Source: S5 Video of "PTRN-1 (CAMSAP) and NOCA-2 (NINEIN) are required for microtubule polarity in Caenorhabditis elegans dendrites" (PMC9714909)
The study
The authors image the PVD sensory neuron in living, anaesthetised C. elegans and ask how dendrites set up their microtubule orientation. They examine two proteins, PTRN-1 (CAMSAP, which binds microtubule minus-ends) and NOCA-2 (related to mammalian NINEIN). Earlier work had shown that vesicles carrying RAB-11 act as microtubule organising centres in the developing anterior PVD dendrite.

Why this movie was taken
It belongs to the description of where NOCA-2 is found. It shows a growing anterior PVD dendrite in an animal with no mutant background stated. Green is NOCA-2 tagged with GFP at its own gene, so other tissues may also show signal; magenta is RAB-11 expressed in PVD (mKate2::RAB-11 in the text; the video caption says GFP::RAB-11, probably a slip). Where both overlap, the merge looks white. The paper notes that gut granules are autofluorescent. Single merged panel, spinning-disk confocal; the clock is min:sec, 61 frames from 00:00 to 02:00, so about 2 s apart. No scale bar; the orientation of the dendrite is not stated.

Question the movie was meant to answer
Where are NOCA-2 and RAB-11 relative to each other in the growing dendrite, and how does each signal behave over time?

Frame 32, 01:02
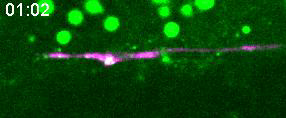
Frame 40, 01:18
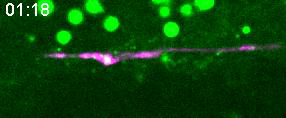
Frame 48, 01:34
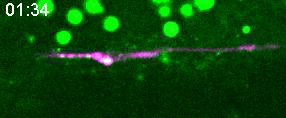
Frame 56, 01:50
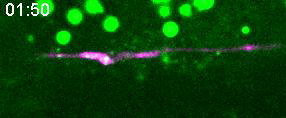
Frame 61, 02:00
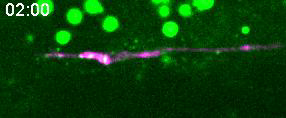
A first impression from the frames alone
A second NOCA-2-rich focus appears at the leading edge of the cluster. Seen: the arm's end is mainly RAB-11 at 01:52. By 01:56 it carries a bright focus strongly weighted to NOCA-2, and at 02:00 overlap is also stronger farther inside the arm, while the somaward core remains. The spot nearer the tip is still visible at 01:56, so that spot did not simply move in. Inference: NOCA-2 may be recruited to the front of the mass, or a loaded vesicle may have run through the arm, giving the cluster two NOCA-2 poles. This could be how the organising centre's active site moves forward without the whole core sliding. The movie ends too early to tell.

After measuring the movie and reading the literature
One more NOCA-2 spot reaches the cluster's front
In the last eight seconds of one movie a small NOCA-2 spot settles at the tipward edge of the RAB-11 vesicle mass, but similar spots sat at or just inside that edge through much of the first minute and another reached the same place half a minute earlier, so this looks like ordinary vesicle shuffling; whether it is a working second pole was not tested.

The functional claim comes first: whether a second active organising pole forms at the front cannot be tested here. The movie has no microtubule marker, covers one dendrite and ends four frames after the spot appears.

The spot itself is real. At the arm's tipward end no strong green peak stood in frames 54-57; one of 24-36 background SD is present in 4 of 4 frames 58-61, and green there nearly doubles (+1306 +/- 201). It begins at 01:54. The tip spot and the core remain.

It is not a new arrangement. A focus stood at x 84-90 in 30 of 32 frames 4-35. From frame 41 to 46 it slid outward from x~86 to 78, and the arm's end was then as green as in the final frames. The NOCA-2-rich colour is weak evidence: green is offset about 0.5-0.7 pixel tipward, colour is stored in 2x2 blocks and RAB-11 is saturated inside the arm. After correction the front spot is slightly greener than the ordinary tip spot in 3 of 4 frames, so a modest excess remains possible.

The likeliest account, at about 60%, is that a vesicle already in the arm moved to its edge and paused. Peaks at 86, 92, 98 in frame 57 become 79, 91, 99 in frame 58, RAB-11 rises at the front with the green, and the rest of the arm loses 865 +/- 501. Against this, that loss is only 1.7 SE, end and arm are not significantly anticorrelated over the movie (p=0.21), and the tip spot also lost 675 +/- 142, so arrival from the tip is a serious rival. The core's loss matches its earlier trend. Of four sudden appearances found by a counter, this one lasted longest. Identity, origin and motor are inferred.

In S3, the one other movie with NOCA-2, foci also change place within seconds by eye, but RAB-11 is not labelled. The source shows several NOCA-2 puncta and says they behave like GIP-2 and RAB-11; it does not describe this event in the passages read, and S7 Fig could not be viewed. The earlier eLife paper on this dendrite, opened here, already describes the gamma-tubulin cluster cycling between tight and dispersed states as it advances, moved by kinesin-1 and gathered by dynein.

What is left as new is small: one NOCA-2 spot at the front of one RAB-11 mass. Faster imaging with comet origins would test whether such a spot matters.

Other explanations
Arrival from the tipward thread or tip spot, about 20%: for, tip-spot green falls by 675, and faint peaks at x 72-75 in frames 56-58; against, thread signal does not rise (-178 +/- 138) and the tip spot persists. Fresh recruitment of NOCA-2 to front RAB-11 membrane, about 12%: for, the end brightens over three frames and corrected G/R is slightly high in 3 of 4 frames; against, RAB-11 rises with it and the front dims by frame 61. Passing from the core, included in the first explanation: not separable. Focus, noise or compression artefact, about 5%: against, 4 frames at 24 SD or more. Second ACTIVE pole: untested, no comet marker in this movie; it could accompany any of the above.

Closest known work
PMC7375809 (eLife 2020; opened): in the same growing dendrite the GIP-2 (gamma-tubulin) cluster on RAB-11 endosomes alternates between one tight cluster and several dispersed puncta as it moves tipward; kinesin-1 moves it, dynein re-clusters it. Same: neuron, stage, organelle, split-and-regroup behaviour. Differs: GIP-2 not NOCA-2. Left as new: only that one NOCA-2 spot was seen at the front of a RAB-11 mass for 4 frames, with one earlier outward slide. PMC9714909 (source, opened): multiple NOCA-2 puncta, similar dynamics stated, single spots not described. PMC4608005 (NOCA-1; found by search, not opened).

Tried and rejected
Composition from colour: not decisive because of channel offset, 2x2 colour blocks and saturated RAB-11; offset correction left a slight excess in 3 of 4 frames. Proof of redistribution by mass balance: suggestive only, and the correlation test was null. The mass-edge finder was unstable. The appearance counter gave 4 sudden events (frames 37, 41, 45, 58); frame 58 lasted longest, 4 frames against 1-2, which goes against calling it wholly routine, though sliding foci are missed by that counter. First panels were cropped at wrong rows and redone.

